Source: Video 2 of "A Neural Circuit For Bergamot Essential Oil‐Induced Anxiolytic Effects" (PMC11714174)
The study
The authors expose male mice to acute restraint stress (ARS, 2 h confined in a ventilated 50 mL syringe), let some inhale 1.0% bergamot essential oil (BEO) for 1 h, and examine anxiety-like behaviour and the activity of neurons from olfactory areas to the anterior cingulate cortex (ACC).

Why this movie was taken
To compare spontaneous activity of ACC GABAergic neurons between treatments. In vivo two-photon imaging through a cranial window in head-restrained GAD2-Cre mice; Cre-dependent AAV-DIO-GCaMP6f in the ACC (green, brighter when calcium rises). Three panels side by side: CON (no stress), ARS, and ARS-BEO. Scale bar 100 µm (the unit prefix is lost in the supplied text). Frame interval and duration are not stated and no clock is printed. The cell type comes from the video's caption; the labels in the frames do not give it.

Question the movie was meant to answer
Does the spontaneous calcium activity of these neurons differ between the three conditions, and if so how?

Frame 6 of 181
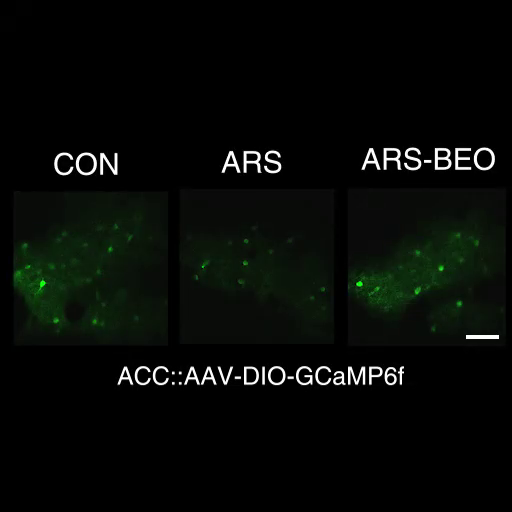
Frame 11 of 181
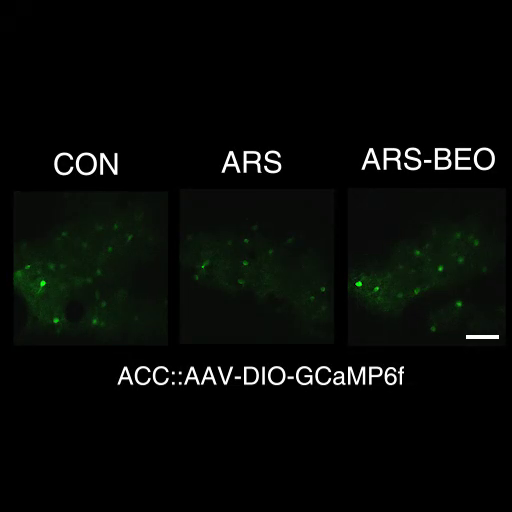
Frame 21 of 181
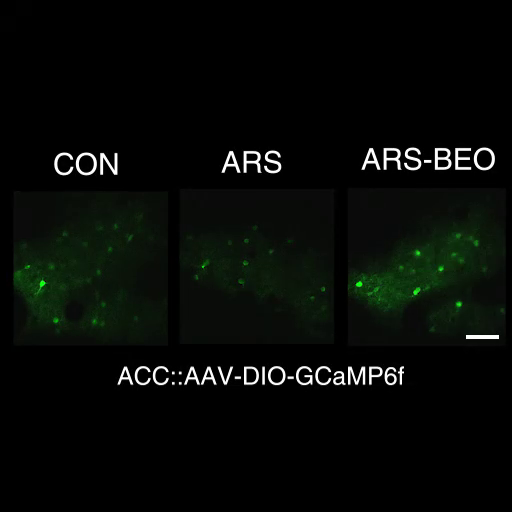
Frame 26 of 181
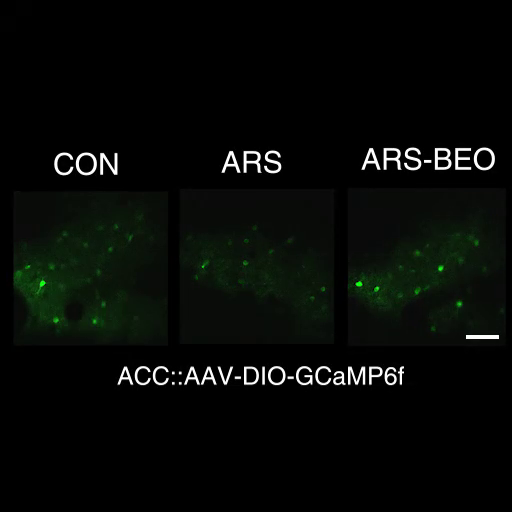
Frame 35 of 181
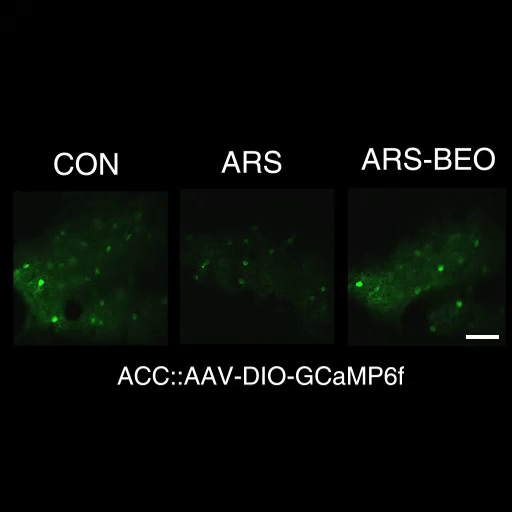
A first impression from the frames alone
Shared waves start almost regularly, then the rhythm breaks. Seen: the noted onsets fall near frames 6, 20, 35, 50, 68, 107 and 167, so the intervals are 14, 15, 15, 18, 39 and 60 frames. The first five events are close to evenly spaced, then large waves become rare. Weak joint rises of neuropil and a few somata occur inside the long gaps, so the rhythm may continue at low amplitude rather than stop. Inference: a slow oscillator (arousal, breathing-related or neuromodulatory) may have paced the GABAergic population early and then lost its grip. The notes count the events but do not discuss their spacing. Five events in one animal could look regular by chance, and the frame interval is unknown.

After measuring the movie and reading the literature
Early waves look rhythmic, but proof is lacking
In one stressed mouse that inhaled bergamot oil, inhibitory neurons of the cingulate cortex brightened together five times about 15 frames apart and then at wider, uneven gaps; the brightenings are real and tend to start with a tiny jolt of the image, but so few events in one animal cannot show that a rhythm existed or was lost.

The tests that would settle this cannot be run: there is one ARS-BEO GABAergic recording, with no frame times and no pupil, movement, EEG or breathing record. What follows describes seven large events in one field.

The first reader's timing is right. With somata masked out, neuropil rises at frames 6, 20, 35, 50, 68, 108 and 167: four intervals of 14-18 frames, then 40 and 59. One rule applied to every panel adds an event at 140, making the late gaps 40, 32 and 27. The change is then a lengthening rather than a collapse, and the early clustering is itself only p = 0.057.

The events look neuronal. In each, 14 to 21 of 21 somata brighten, and 11 to 21 still do after local neuropil is subtracted, against 0 to 6 in quiet frames. Their gains differ widely, unlike a laser or display change. However, the image also jolts slightly at onset: 0.47 px against a typical 0.24, more than brightness change alone produces. Small movements therefore tend to accompany wave onset; axial motion may contribute.

Regularity is suggestive only. Lag-15 autocorrelation in the first 70 frames is 0.76, above the other five panels in that range. It has p = 0.032 against smooth noise over windows, but 0.046 to 0.176 against random pulses with a refractory gap, without correction for six panels. Over the whole clip p = 0.10, and after frame 76 p = 0.72. The stressed panel has intervals of 48, 49 and 24, so I cannot call it clearly irregular; four events decide nothing.

Does the rhythm continue quietly? Weak rises at 81, 122 and 141 involve 3, 8 and 6 of 21 somata. A grid of 14.65 frames fits one selection of late events (p = 0.026), but not the two large ones (p = 0.36) or another selection (p = 0.10), and late events alone show no period. It is not shown.

The likeliest reading is ordinary: inhibitory cells co-activate at arousal shifts or small movements, with early evenness by chance. The cause is inferred. The nearest opened result is mass co-activation of cortical VIP interneurons; ultraslow neuromodulation in waking is also known. What remains new is an unproven run of four intervals.

The paper reports amplitude only. Figure 5C shows recurring transients but analyses no timing; Figure S11 shows expression only. An oscillator losing its grip is not demonstrated.

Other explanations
1. True slow oscillator, regular and then weaker or interrupted: 0.20. For: 4 of 4 early intervals are 14-18 frames, window-corrected p 0.032; with early events fixed, five late peaks fit a 14.65-frame grid, R 0.83, p 0.026. Against: that late set depends on a threshold; the 2 large late events give p 0.36, four events 108-168 p 0.10; late events alone p 0.37; the early 15.4-frame fit predicts 83, 98, 114, 129, 144, 160, 175 against observed 81, 108, 115, 122, 127, 141, 154, 168, no event at 98 and the large one at 108 missed; weak events involve 1-8 of 21 somata. Continuation at low amplitude is not shown.
2. Axial or lateral motion as the main source of the brightening: about 0.12. For: onset steps, fall of image similarity with brightness (r -0.67). Against: steps are below 1.1 px while brightness stays up for 4-6 frames; the dark hole and outlines stay in place by eye; unequal soma gains. Axial motion cannot be tested in one plane.
3. Codec, laser gain or splice: about 0.03. Against: stable dark floor, unequal gains, no level correlation with other panels. CON and BEO up-steps at 35, 68, 108/109, 167 coincide (p 0.055), so step timing may be sharpened by the encoder.
4. State change with rising tonic activity: compatible with any of these; the rising floor could equally be focus drift.
5. Breathing: unlikely, inferred only from the minutes-long scale of Figure 5C.

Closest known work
Nearest opened: PMC9683790, VIP interneurons across mouse cortex activated together (58% at once) by reinforcers, and arousal- and running-related. Same: mass interneuron co-activation in awake head-fixed mice. Differs: VIP only, reinforcer-driven; what is left as new here is only an unproven run of four near-even intervals in ACC GAD2 cells.
PMC11714174 (source, opened): same clip, amplitude only.
PMC6338468 (opened): field-wide neuropil bursts of striatal cholinergic interneurons; other region and cell class, no regular train described in the passages read.
PMC12252544 (opened): ultraslow serotonin oscillation, peak near 0.015 Hz, in NREM and waking; hippocampus.
PMC10781645 (opened): ultraslow oscillatory sequences in entorhinal cortex; slow visual-cortex activity may follow running speed.
Abstracts only: PMC10238096, PMC5105162, arousal-linked cholinergic and noradrenergic axons; PMC13524380, about 0.02 Hz noradrenaline bouts in NREM. PMC10272719: keyword search only, no match.

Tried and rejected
Keyframe pacing: refresh points do not match wave onsets. Uniform gain: unequal soma ratios. Neuropil bleed-through as the only soma signal: 11-21 of 21 somata still rise after subtraction. My own earlier statement that motion is negligible in this panel: withdrawn, since onset steps are significant and not explained by brightness. My earlier statement that both other GABA panels are clearly uneven: withdrawn for ARS (48, 49, 24). Low-amplitude continuation: marginal. Matching Figure 5C to the movie: inconclusive. Spatial propagation: not tested.

